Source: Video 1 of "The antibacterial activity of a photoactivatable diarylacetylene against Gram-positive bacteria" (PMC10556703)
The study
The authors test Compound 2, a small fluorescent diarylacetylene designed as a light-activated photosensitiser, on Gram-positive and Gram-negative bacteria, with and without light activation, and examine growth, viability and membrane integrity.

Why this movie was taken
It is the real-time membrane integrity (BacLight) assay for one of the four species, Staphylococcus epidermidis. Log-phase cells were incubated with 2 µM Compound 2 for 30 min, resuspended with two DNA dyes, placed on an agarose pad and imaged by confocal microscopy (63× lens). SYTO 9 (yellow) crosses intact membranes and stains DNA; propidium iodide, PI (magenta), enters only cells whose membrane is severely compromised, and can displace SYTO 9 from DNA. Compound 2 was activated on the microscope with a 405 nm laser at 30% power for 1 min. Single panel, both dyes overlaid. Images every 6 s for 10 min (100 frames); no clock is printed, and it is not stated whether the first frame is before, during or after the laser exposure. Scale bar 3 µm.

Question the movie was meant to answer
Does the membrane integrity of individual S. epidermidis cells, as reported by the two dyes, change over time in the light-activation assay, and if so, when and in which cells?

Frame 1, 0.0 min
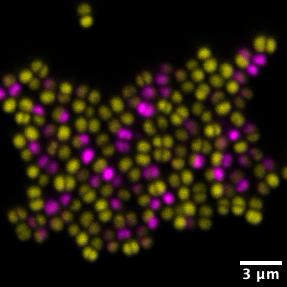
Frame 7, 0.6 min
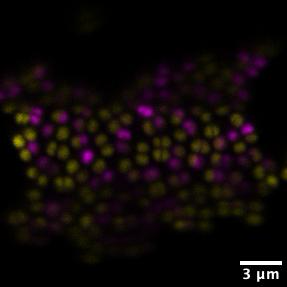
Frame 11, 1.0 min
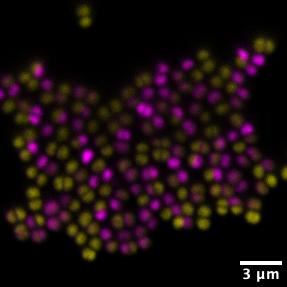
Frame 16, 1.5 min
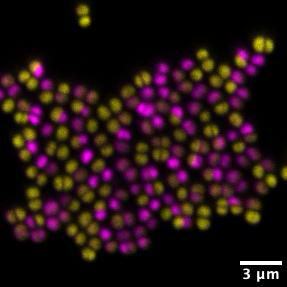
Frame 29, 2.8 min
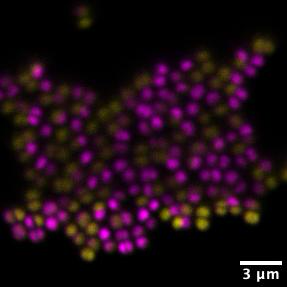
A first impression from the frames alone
Near-synchronous membrane failure coincides with an abrupt focus break. Seen: between 0.5 and 1.1 min many SYTO 9-rich cocci become PI-dominated, several within one frame interval at 0.6 min, as focus drops to a narrow band within a single scan. A slow drift would not be expected to defocus the sheet so abruptly. Inference: recording may have paused for the 405 nm exposure, with heating or pad movement shifting focus. If so, the 'burst' is damage accumulated over an unrecorded minute and the earlier frames are the pre-light baseline. This changes how the kinetics of the whole movie are read.

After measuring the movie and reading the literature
Sudden dye switch at a focus break
Between two consecutive frames the picture loses focus and a few bacteria (4 of 33 that could be judged) abruptly look membrane-damaged; the switch is more than blur, but an unrecorded pause for the activating laser, which cannot be tested here, is a simpler reading than cells failing together within six seconds.

Do Staphylococcus epidermidis cells lose membrane integrity together at 0.6 min? The tests that would decide, laser and time logs and control movies, are not available, so the cause stays open.

The focus break is clear. Correlation with the previous frame drops from 0.99 to 0.79 at frame 7, only a middle band is sharp, and focus returns by frame 14. Part of the apparent burst is false: the dyes go out of focus separately, in opposite senses in frames 8 and 10, so the PI count peaks at frame 10 and falls again.

A smaller, lasting change remains. Among 33 low-PI cells in the band that is sharp in both channels, 4 cross to PI dominance at frame 7 and all 4 stay there; blurring frame 6 by up to 4 px produces none. Of the 8 cells there that become PI-rich, 4 jump strongly, 2 slightly and 2 not at all, while none of 22 non-converters exceeds a step of 0.16. Six of the 8 lose more SYTO9 than any non-converter, although refocusing alone also moves this measure. The bottom cluster changes too, but only somewhere between frames 6 and 9. Across the field 18 of 111 low-PI cells convert by frame 14. After frame 13 no cell makes a comparable step.

Seventeen cells that convert later need 18-62 frames. A missing interval at frame 6-7 is therefore attractive, and the described one-minute laser exposure is the natural candidate, at about 55%. Dimming of 38 of 47 PI-bright cells fits bleaching, but most recover by frame 30. Other measures do not confirm a minute: the 33-cell average step is worth about six later frames, drift suggests 3-6 frames, and extrapolation none. Fast damage under a laser running during recording, or an operator pause, remains possible. Frames 1-6 already show rising PI, so they are not a quiet baseline.

The paper plots a steep bulk PI rise in this species right after light (Fig 6) and shows before and after images, but gives no laser time within the movie. Its 'all cells' contrasts with 25 of 181 still SYTO9-rich here. A single-cell study reports compressed PI onset in S. aureus. What is left is a caution: do not read frame 6 to 7 as a 6 s step without the timestamps.

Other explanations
1. Continuous 6 s recording with the laser on during frames 7 onward; fast damage, no gap (about 20%). For: Fig 6 shows S. epidermidis PI rising steeply straight after light, though read only every 4 min; PI keeps rising to frame 20. Against: no added background light in frames 7-13 (SYTO9-channel background falls from 1.01 to 0.08 and returns to 0.88; weak, since 405 nm need not leak there and display clips low values); most SYTO9 loss is already present in frame 7.
2. Light before frame 1, then an operator pause or stage disturbance (about 15%). For: caption says 'following photoactivation'; PI already rises in frames 1-6 (f>0.5 count 46 to 56); later brightness recoveries at 24-25 and 29-30 look like refocusing. Against: those bring no composition step (28->30 correlation 0.995).
3. Pure focus artefact (about 5% for the lasting step). For: explains dimming, the frame-10 peak, and probably steps of 0.17-0.20, which 4 of 22 non-converters nearly match. Against: blur control and persistence in 4 of 4.
4. Bleaching or continuing staining. SYTO9 bleaching is documented; may explain frames 1-6 but not the PI gain in selected cells.

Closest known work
Nearest: PMC13628624 (opened by passages): single-cell PI kinetics on agarose pads during photodynamic treatment; S. aureus has a compressed onset with heterogeneity mainly after PI entry. Same: near-common onset in a staphylococcus, then variable progression. Differs: other species and photosensitiser, PI followed during illumination, with light-only controls. PMC10556703 Fig 6 (opened): the same steep light-linked PI rise in bulk. PMC4337318 (opened by passages): SYTO9 bleaching and incomplete replacement by PI, a caution for the ratio. PMC6482146 (search summary only): PI overstates death in adherent S. epidermidis. Left as new: only that this movie has a one-frame composition step at its focus break, a caution about the file rather than new biology.

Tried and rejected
Raw f counts in frames 7-11: rejected, channels differ in focus. First drift run failed with a software error. Drift clock: 3-6 frames, weak; may be refocusing shift. Back-extrapolation: median origin frame 10, scattered, against measuring a gap. Blur as full explanation: 0 of 33 crossings at 1-4 px, 1 of 33 at 6 px, so heavy blur can create one. SYTO9-only ratio as fully focus-proof: not so, median 0.81 at 29->30. Compound fluorescence as a laser marker: no rise. Duplicated frames: none (smallest adjacent difference 2.30). My earlier statement that late cells switch in 10-16 frames came from two selected traces; the counted result is 18-62 frames in 17 cells. My earlier mean step of 0.36 hid that only 4 of 8 converters jump strongly.

